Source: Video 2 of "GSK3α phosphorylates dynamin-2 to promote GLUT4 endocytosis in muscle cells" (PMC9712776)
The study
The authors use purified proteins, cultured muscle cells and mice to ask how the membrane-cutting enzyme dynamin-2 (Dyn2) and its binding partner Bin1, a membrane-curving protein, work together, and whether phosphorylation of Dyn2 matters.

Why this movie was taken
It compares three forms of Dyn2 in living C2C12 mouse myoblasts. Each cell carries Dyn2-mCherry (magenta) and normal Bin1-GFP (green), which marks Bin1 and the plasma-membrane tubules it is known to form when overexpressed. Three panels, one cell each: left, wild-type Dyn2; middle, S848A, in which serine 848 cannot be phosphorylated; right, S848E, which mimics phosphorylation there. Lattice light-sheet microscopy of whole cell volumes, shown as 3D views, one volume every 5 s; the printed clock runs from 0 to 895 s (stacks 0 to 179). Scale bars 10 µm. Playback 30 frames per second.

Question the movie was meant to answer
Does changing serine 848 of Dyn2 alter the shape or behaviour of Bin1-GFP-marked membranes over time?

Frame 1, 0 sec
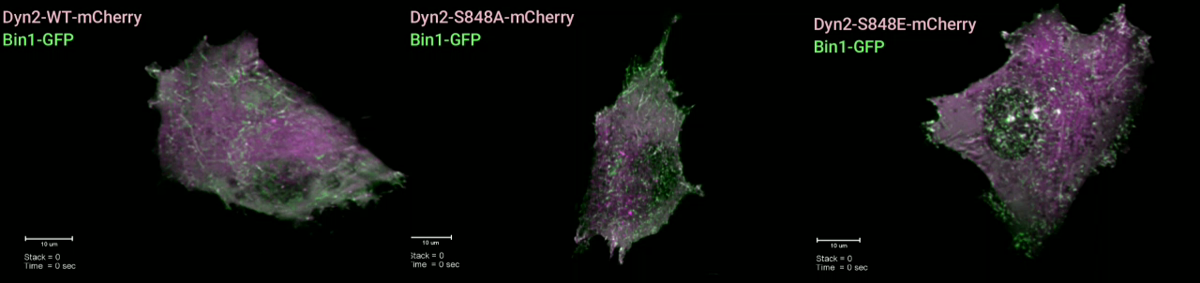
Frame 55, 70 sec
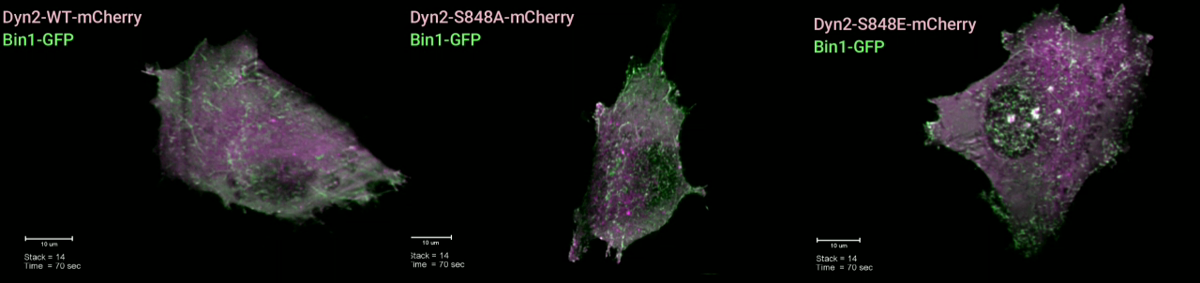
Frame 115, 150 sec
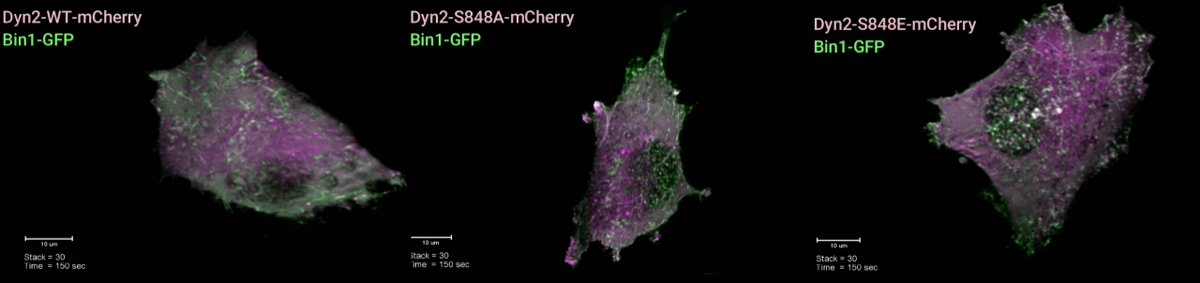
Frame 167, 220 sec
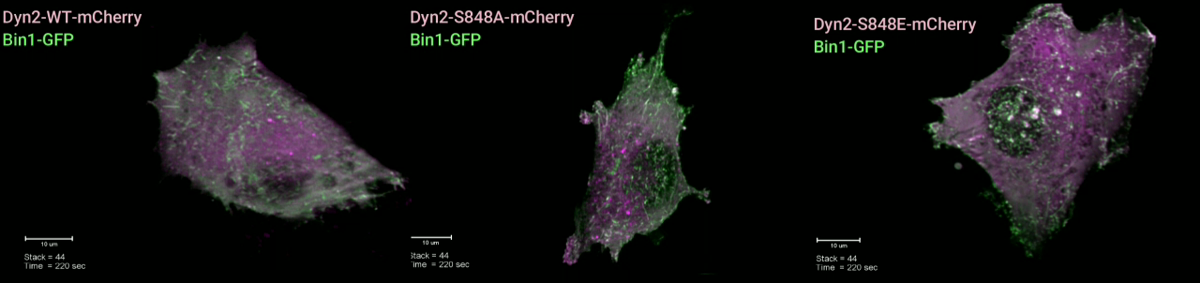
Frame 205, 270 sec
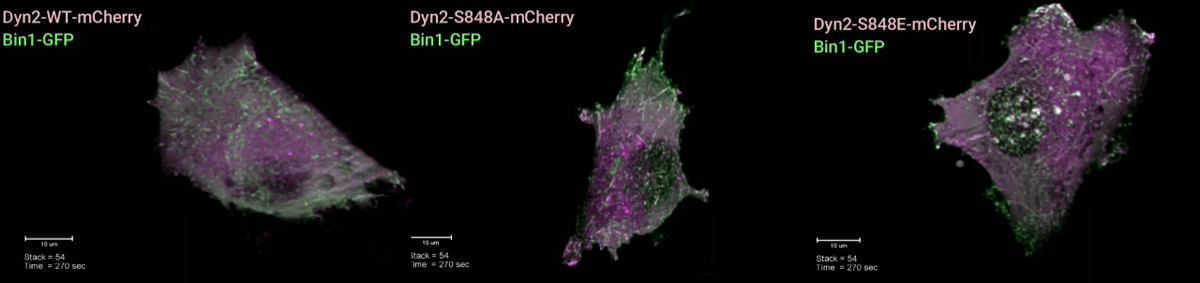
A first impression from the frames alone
Bright deposits hold both proteins in S848E but mostly Dyn2 alone in WT and S848A. Seen: the large clusters of the S848E cell are rich in Dyn2 and Bin1 together. The prominent puncta that accumulate beside the nucleus in S848A, and more weakly in WT, are Dyn2-rich and Bin1-poor. If the phosphomimetic only weakened Bin1 binding, the opposite might be expected. Inference: S848E may keep the two proteins together on compact membranes while failing to support long tubules, or the compartments may simply differ. Differing expression and one cell per form limit the claim.

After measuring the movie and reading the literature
Red-only spots build up during filming
In one cell per protein form, bright spots carry both colours in the S848E cell and increasingly red alone in the other two, but most red-only spots build up during filming and similar ones appear outside the labelled wild-type cell, so they are not safe evidence that the mutation changes how the two proteins pair.

Dynamin-2 cuts membrane and Bin1 bends it; the paper argues that phosphorylating Dyn2 at serine 848 loosens Bin1's hold and lets Dyn2 cut Bin1 tubules. The first reader saw bright spots with both proteins in the phosphomimetic S848E cell but mainly Dyn2 in WT and S848A. What would test that as a mutation effect, many matched cells with a lysosome marker and an untransfected control, is not available: there is one cell per form and no second movie of these mutants.

The colour difference is real in those three cells. In S848E, 0-2 of 36-57 magenta spots are red-only at 15 of 15 times, and the difference survives normalising each channel. A 12-pixel shift destroys the overlap. The large S848E clusters match in both channels from the first frame.

But the difference builds during filming. At frame 1, red-only spots number 0 of 49 in S848E, 4 of 34 in S848A and 1 of 24 in WT. By frame 673 S848A has 19 of 34; WT peaks at 9 of 17 and ends at 6 of 24. Of 20 tracked red-only spots, red rises in 15; these were chosen at the end, which favours a rise, and most were too faint early to say whether they once held Bin1.

Red-only spots also appear outside the labelled WT cell, from nothing at frame 1, peaking at frame 385 as the WT cell's own red-only count peaks. A red spot is therefore not proof of Dyn2 in that cell. Lysosomal mCherry, which is known to persist, or red autofluorescence is my inference; the cause is untested and a weakly transfected neighbour could explain it.

Several measurements cut against this reading. No outside spots were found near S848A, whose red-only count keeps rising while its diffuse red falls from 72 to 58, as true recruitment or bleaching could do. S848E makes almost none under the same filming, and the Video 1 Bin1-WT cell shows no build-up.

Pairing is not unique to S848E: fine contrast is correlated between channels in all three cells, and Fig. S2D shows both proteins on WT and S848A tubules and on S848E vesicles. S848E binding to Bin1 is reduced, not lost. Bleed-through through the shared dual-band filter is not excluded.

The nearest opened work beyond the source found CNM dynamin-2 mutants still colocalising with shortened Bin1 tubules. A genotype effect is possible but unlikely; the practical point is to check red-only puncta against untransfected cells before calling them Dyn2.

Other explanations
(a) Dyn2 gathering on genuine Bin1-free compartments in WT and S848A, about 22%. For: diffuse red falls in S848A as spots brighten; near-nuclear position beside green-only ribbons. Against: red-only spots outside the WT cell; diffuse red steady in WT.
(b) Genotype effect (S848E keeps both proteins on compact membranes or prevents Dyn2-only puncta), about 8%. For: S848E has 0-2 red-only puncta at 15 of 15 times; more vesicular Bin1 in n at least 100 cells (Fig. 3F). Against: one cell per form, no usable frame-1 difference, reduced SH3 binding.
(c) Bleed-through whitening S848E, about 6%: one dual-band 523/610 filter was used. Against: bright S848A red spots have little green. Raw expression and per-panel scaling are unknown, so not excluded.
(d) Display rescaling or gain, about 4%: a constant gain is excluded by normalisation; a changing display floor is not fully excluded, though diffuse red was steady in WT and S848E.
S848E still pairing with Bin1 needs no new mechanism: SH3 pulldown falls only to about 0.65 (Fig. 3C) or 0.4 (Fig. S2C) of WT.

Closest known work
Nearest: PMC9712776 (source, opened): same cells; shows two-colour S848E vesicles and weaker binding; does not quantify pairing per spot or discuss red-only puncta.
PMC7949082 (opened, keyword passages): in C2C12 cells CNM dynamin-2 mutants form larger puncta, shorten Bin1 tubules and still colocalise with Bin1. Same: compact Bin1 membranes retaining Dyn2. Differs: other mutations, no S848, no time-built red-only spots in the passages read.
PMC3931630 (opened, keyword passages): mCherry persists in lysosomes and can be cleaved from its partner; a lysosomal protein, not dynamin.
PMC10624656 and PMC10740933 (not opened; search openings only): lysosomal lipofuscin autofluorescence, in microglia and retina.
Left as new: only the untested build-up of red-only spots in this movie, most likely ordinary.

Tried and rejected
Rejected: constant display gain (normalisation), crowding (12 px shift), 2 px misregistration (contrast survives, smaller in S848A), saturation. Not settled: whether red-only puncta began with Bin1, since most were too faint early for a ratio; bleed-through; a changing display floor. K436X in Video 1, a weaker SH3 binder, has more Bin1-poor Dyn2 peaks (45-65%), the trend the first reader expected, but many may be texture of thick cytosol and it is one cell (a check stopped before the later K436X times).

